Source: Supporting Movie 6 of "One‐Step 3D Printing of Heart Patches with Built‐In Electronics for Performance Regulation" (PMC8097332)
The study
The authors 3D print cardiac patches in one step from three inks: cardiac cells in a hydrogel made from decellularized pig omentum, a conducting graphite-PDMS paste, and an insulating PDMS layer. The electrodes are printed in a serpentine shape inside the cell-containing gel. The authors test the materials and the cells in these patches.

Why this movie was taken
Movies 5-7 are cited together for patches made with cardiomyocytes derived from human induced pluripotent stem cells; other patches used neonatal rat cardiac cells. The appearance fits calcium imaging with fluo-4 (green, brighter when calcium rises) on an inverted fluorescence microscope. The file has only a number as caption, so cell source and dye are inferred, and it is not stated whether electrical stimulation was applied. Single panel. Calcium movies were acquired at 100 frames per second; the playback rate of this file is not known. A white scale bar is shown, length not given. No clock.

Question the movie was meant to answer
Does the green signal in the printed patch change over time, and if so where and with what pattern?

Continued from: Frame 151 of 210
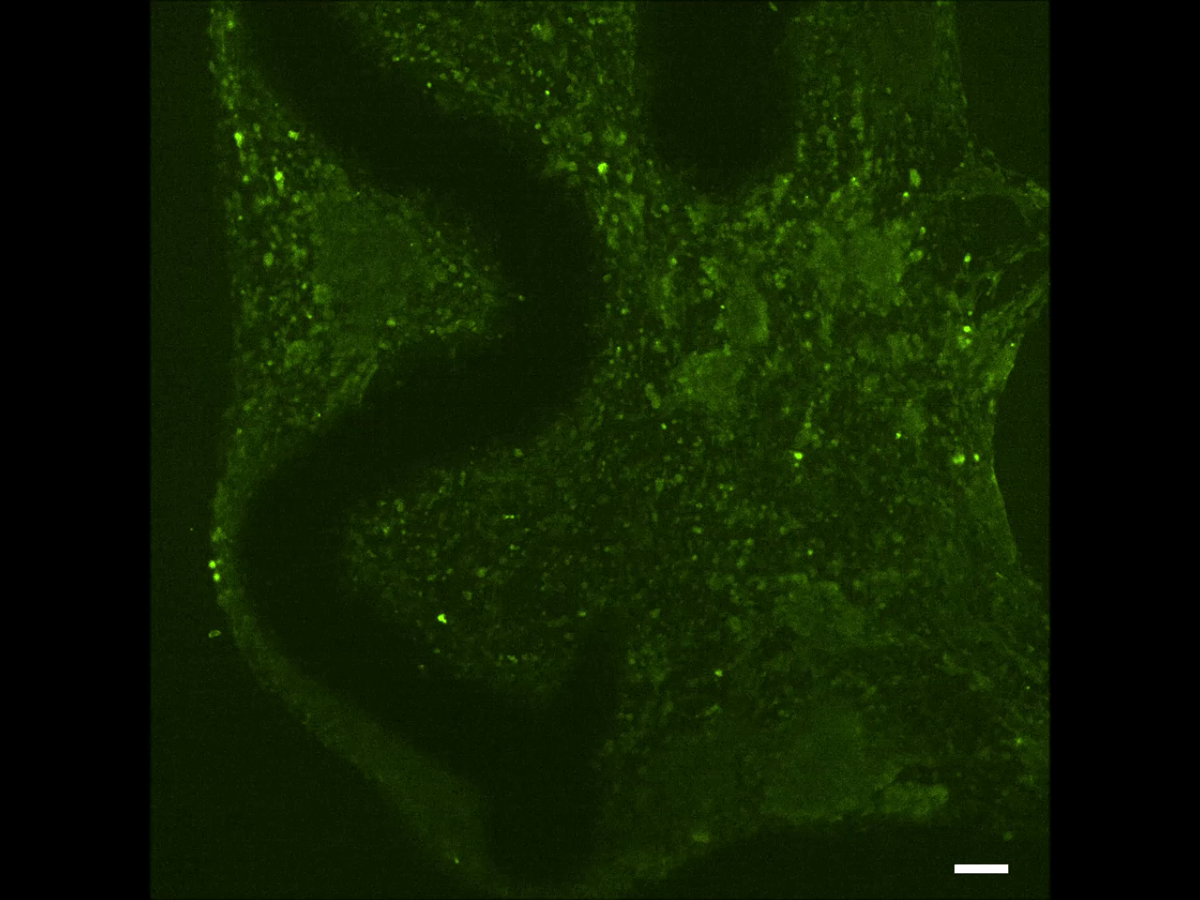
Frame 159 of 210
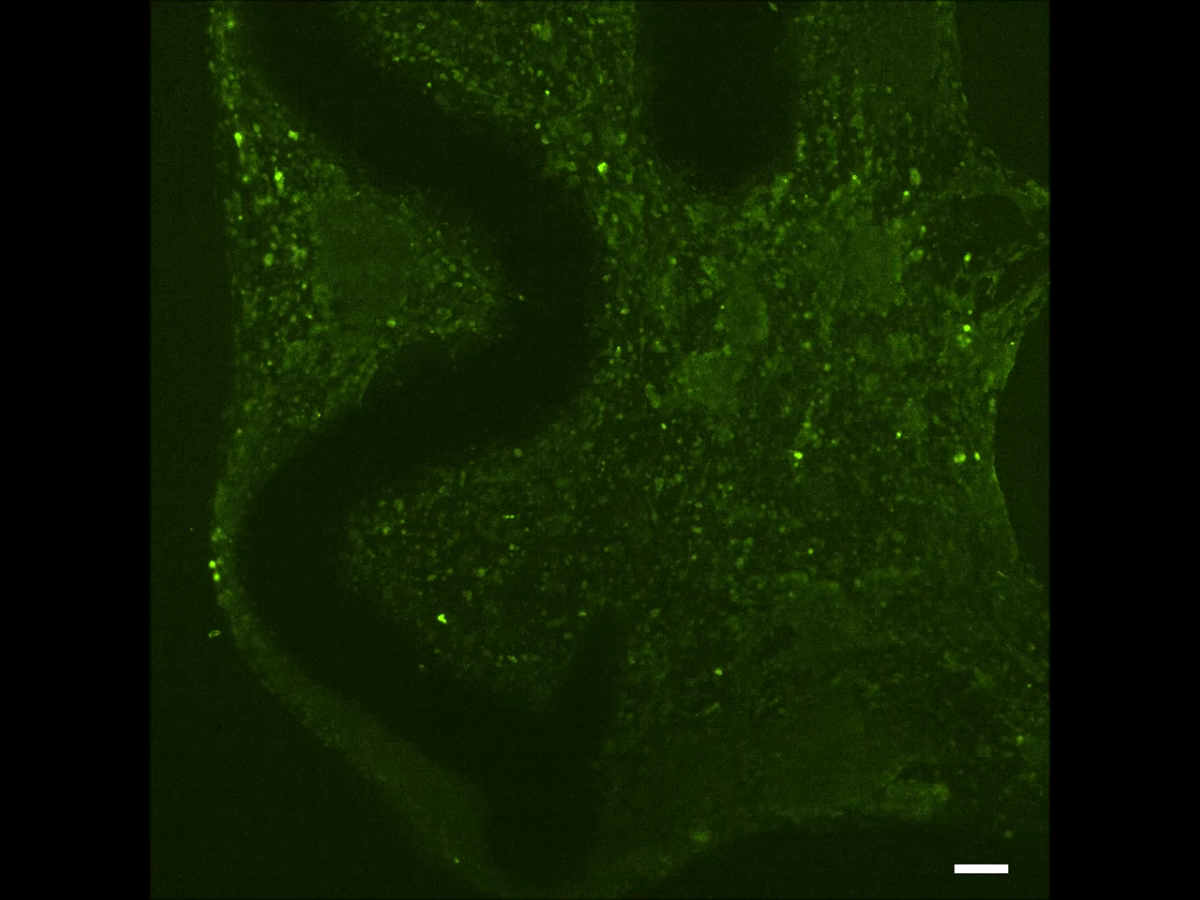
The tissue between the electrode and the free edge is returning toward rest, with calcium removal now outpacing release in every main group that fired. The upper cluster and the two central patches pass their peak near frames 151 to 154 and fade smoothly, but they still hold more than half of their signal at the end. The patch nearest the bend keeps its calcium longest, in keeping with its place at the end of the cluster-then-patches sequence. The free edge was already falling and is down to about a fifth, so its lead over the centre persists to the end of the transient. The sheet near the lower margin leaves its plateau and sinks by half.

Beyond the electrode, the enclosed patch goes on clearing calcium, from about half of its peak to a third. None of these groups starts a new beat, so they are heading for another shared rest, although the centre is not there yet. If the edge keeps an interval of about 45 to 48 frames, it should fire again near frame 174 to 177; the centre's timing will show whether this beat's edge-first order reflects coupling.

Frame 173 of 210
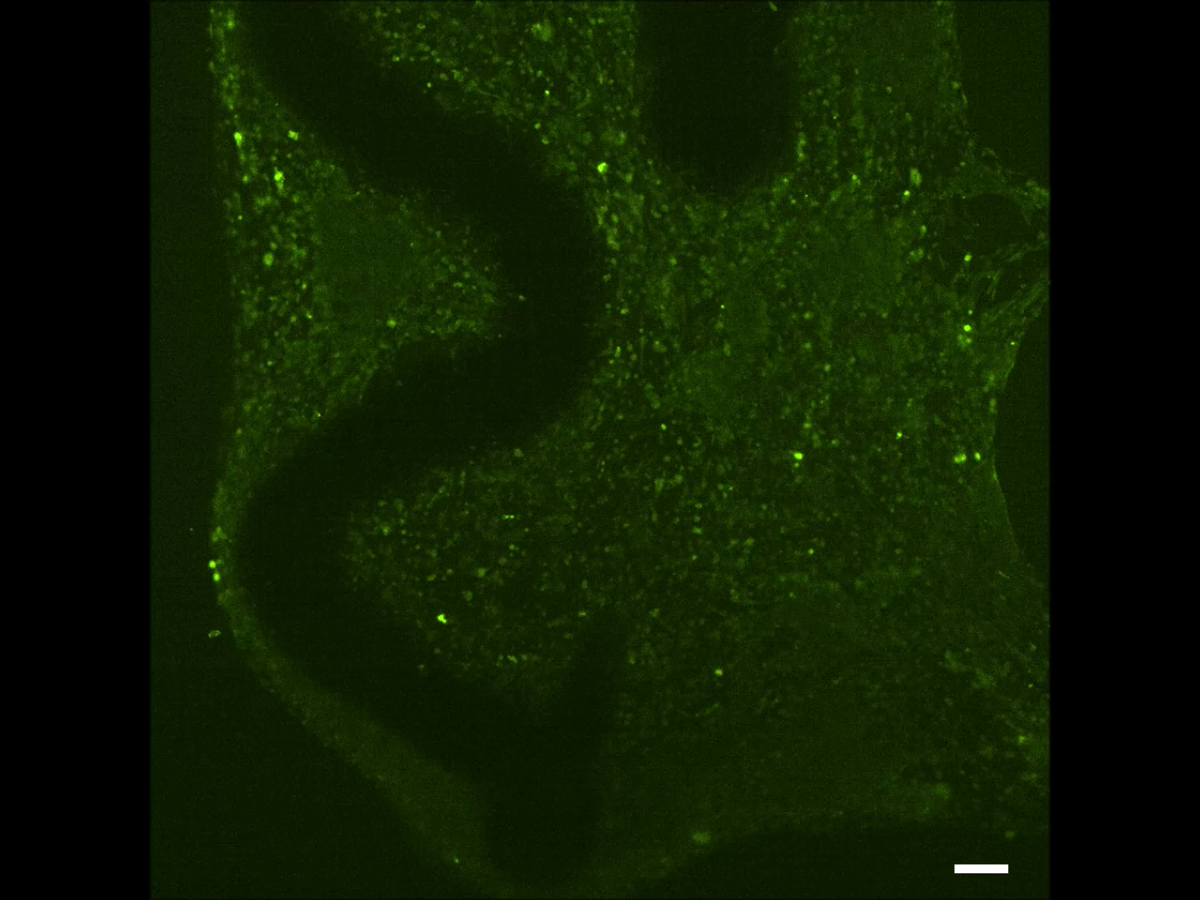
The tissue between the electrode and the free edge completes its rest, and a new round of calcium release is just beginning at separate places. The two central patches and the upper cluster keep clearing calcium until their outlines almost vanish, and the sheet near the lower margin sinks too. Two small groups start near frame 169: the strand below the free edge, on its 23-frame beat, and a few cells in the gap between the bend and the upper electrode segment. By the end the rest of the gap and the cells beside the bend are rising after the gap cells, while the edge itself shows at most a faint start, so its predicted firing is not yet confirmed.

The bend strip rises while the central patches are still low, as it did near frame 36. This weakens my view that these cells mainly share the central excitation; the gap cells are probably their trigger when the centre does not get there first. Those gap cells have also fired without recruiting the strip, near frame 63, so the link is unreliable. Beyond the electrode, the enclosed patch stays low, without a clear new beat.

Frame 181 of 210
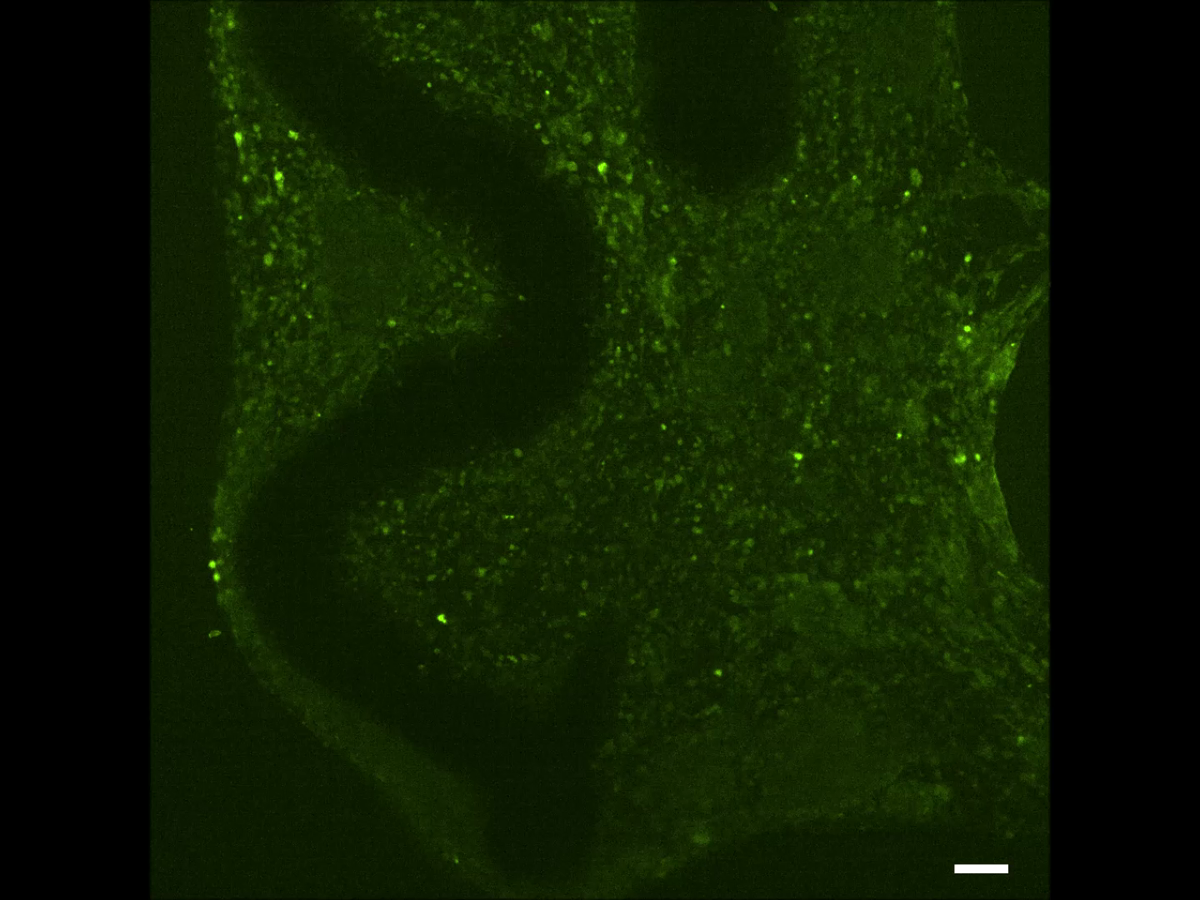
The free edge now fires as predicted, starting at about frame 174 to 176, so its cycle of roughly 45 to 48 frames holds again. The strand below the edge fired about five frames earlier, so the edge has again followed every second beat of that faster group, as expected from 2:1 conduction. Calcium rises in the lower part of the edge first and reaches the upper part within about two frames. The main lower cluster follows near frame 178, the small cluster just inside the edge near frame 179, and the lower-margin sheet near frame 180. The small cluster has now lagged the edge in four beats in a row, which strengthens the case for gap-junction spread inward over this short distance.

The bend strip keeps filling, and the signal extends up along the electrode by frame 176, a few frames after the gap cells, as it did near frame 38. The upper cluster and central patches stay low. After the edge's previous beat, the sheet and then the upper cluster fired in turn; this time the sheet has only just joined. If the edge drives the centre, it should fire within about 10 frames; a start nearer frame 200 would favour its own slower rhythm. Beyond the serpentine, the pocket stays at rest.

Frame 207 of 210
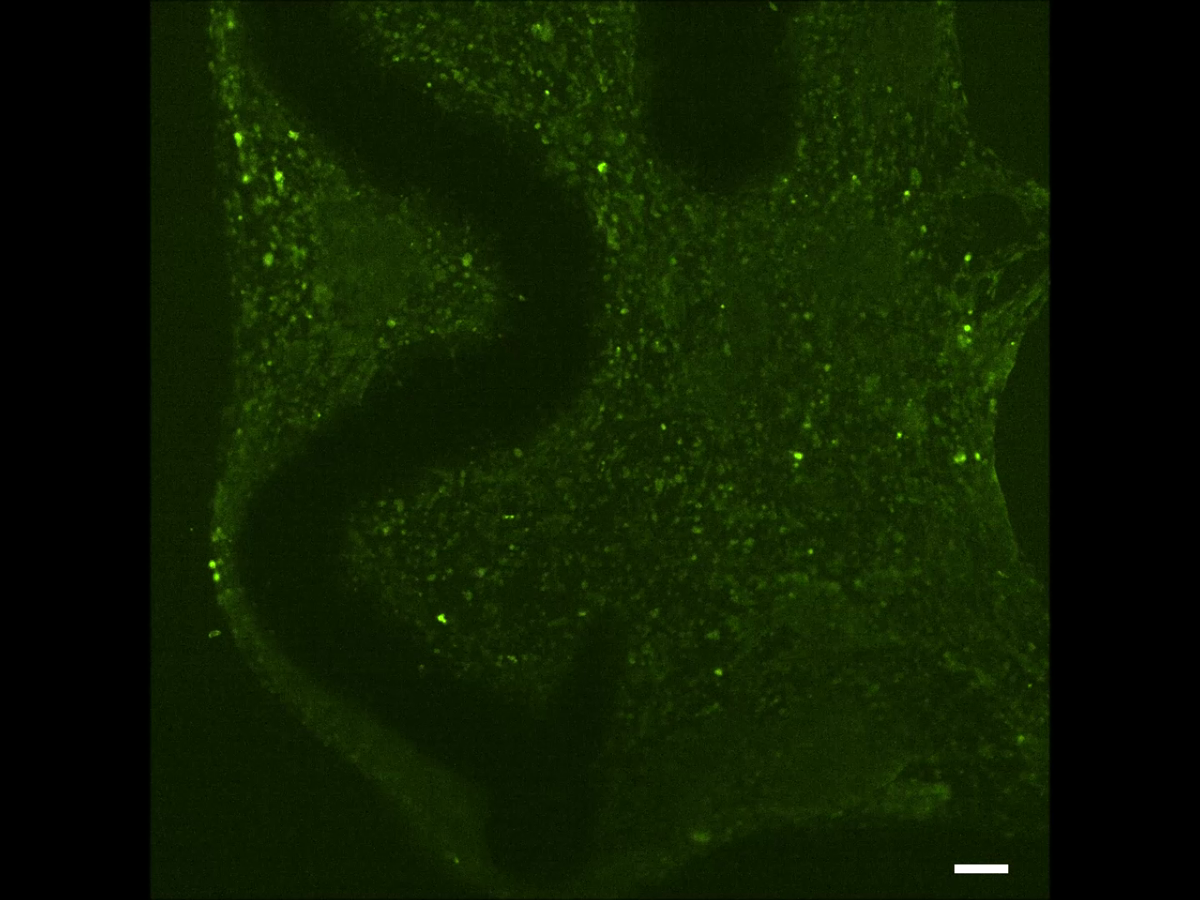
The free-edge tissue completes its beat while the pocket beyond the serpentine begins its third. Calcium in the edge cells peaks around frame 188 and then falls steadily to near rest. The small cluster just inside peaks a couple of frames later, the lower cluster near frame 193 and the lower-margin sheet near frame 197, again in the order they fired. The strand below the edge fires near frame 192, but the edge keeps relaxing, another unanswered alternate beat. Cells beside the bend also relax, and the gap cells fire near frame 198 without recruiting them.

The central patches show no transient within 10 frames of the edge firing, nor by the end, as in the beat near frame 57. This time excitation reached the sheet and still went no further, so conduction to the upper cluster probably fails on some beats, although an independent, irregular central rhythm remains possible.

Beyond the electrode, a cell at the pocket tip fills slowly from about frame 184, but the enclosed patch fires only near frame 206, more than 20 frames later. With the tip lagging the patch at frame 76 and leading it now, these cells probably keep their own time. The patch's interval is about 80 frames, close to its previous 75, which supports a local pacemaker.

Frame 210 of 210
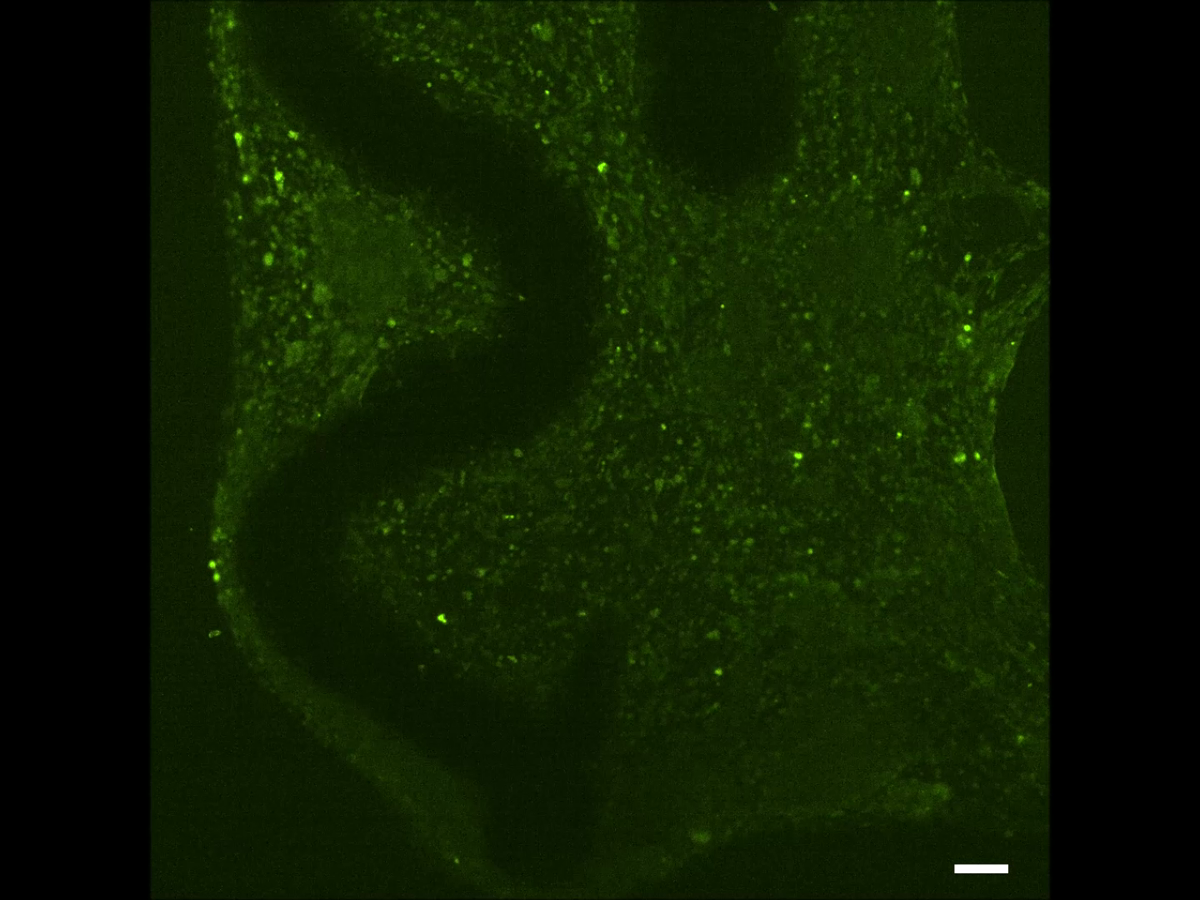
The pocket beyond the serpentine is still in the upstroke of its third beat when the movie ends. The elongated cells along the lower limb of the bend, which began about a frame after the enclosed patch, go from faint to distinct by about frame 209, along with clusters beside them, while the patch keeps filling past half of its usual peak. The patch has led the lower limb by about one frame in all three beats, so the pocket probably has a stable local trigger in or beneath the patch and quick spread outward. The tip cells do not fit this order and seem to fire separately.

Across the electrode, the free edge and central patches stay low, so this excitation has not visibly crossed. Over the whole movie, the tissue cycles calcium as several loosely coupled groups. Spread within and sometimes between neighbouring groups is orderly, but no wave covers the whole patch. Whether the electrode blocks conduction, or the cells are simply too sparsely connected, remains unresolved.

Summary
The patch is engineered heart tissue whose cells, probably human iPSC-derived cardiomyocytes, repeatedly release and clear calcium around a cell-free printed electrode. In cardiomyocytes generally, depolarization triggers store release, then SERCA and the sodium-calcium exchanger remove the calcium. In the main groups, about half of each rise takes three frames and the rest about ten; half the fall takes about ten frames and the tail 30 or more.

Several groups kept different timing. The concave free edge was already raised at frame 1, then fired near frames 35, 80, 128 and 175. The central patches fired near frames 4, 79 and 140, each time after the upper cluster, missing the edge's beats near 35 and 175. Beyond the serpentine, the pocket fired near frames 51, 126 and 206. A small strand below the edge fired about every 23 frames, and the edge followed every second beat. Groups overlapped near frames 92 and 147, and the tissue between electrode and edge was quietest near 32, 72, 126 and 171. Short, repeated lags suggest local gap-junction coupling. Long-range coupling looks weak or intermittent, with several pacemaker regions.

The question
Yes: the signal changes repeatedly, as regional transients rather than one patch-wide flash or wave. The pocket is raised at frame 57 while the central patches are low. At frame 110 the pocket is low and the tissue across the electrode is settling. At frame 151 the central patches are high as the edge declines, and at frame 210 the pocket rises alone. Some beats do travel: near frames 122 to 141, activity passed from the strand to the edge, lower cluster, lower-margin sheet, upper cluster and central patches in turn. Other areas, such as the cells inside the lower loop of the serpentine, show no clear transient. The movie answers where and with what pattern clearly for these regions. It answers the mechanism only partly: few beats, an unknown playback rate, unstated stimulation and an inferred dye leave pacing, conduction block and independent pacemakers incompletely separated. It does not show whether the electrode impedes conduction.

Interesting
1. The strand fires near frames 29, 52, 76, 99, 122, 145, 169 and 192, and the edge rises 3 to 6 frames after the first, third, fifth and seventh. This is probably 2:1 conduction from a small, fast pacemaker into a larger tissue that recovers slowly. Movie 7, which appears to show this corner at higher magnification, has the same pattern: 24 frames for the strand, 47 to 49 for the edge. I am fairly sure of the timing, less of the mechanism, since the edge could have its own rhythm; the lower-margin sheet may also have helped trigger the edge near frame 80. Silencing the strand, or imaging voltage, would test it.

2. The pocket keeps 75 to 80 frames between beats, and its central patch leads the lower limb by about a frame each time, while tip cells fire at unrelated times. Single cells elsewhere also beat alone, one about every 13 frames. These may be pacemaker-like cells with too few contacts to drive their neighbours. In rat cardiomyocyte monolayers, a PDMS substrate gave more, less stable activation sites with a tendency to less connexin 43 (PMC4452796); whether that applies here is unknown. Connexin 43 staining of the imaged patch would help.

3. Broad, smooth patches fire nearly as units among scattered rounded cells, and the central ones can skip an edge beat. They may be well-coupled cardiomyocyte islands separated by poorly conducting gel. The unit-like firing is fairly clear; the structure is a guess, since blur also smooths signal. Staining for connexin 43 and troponin, then pacing the edge while blocking gap junctions, would test it.

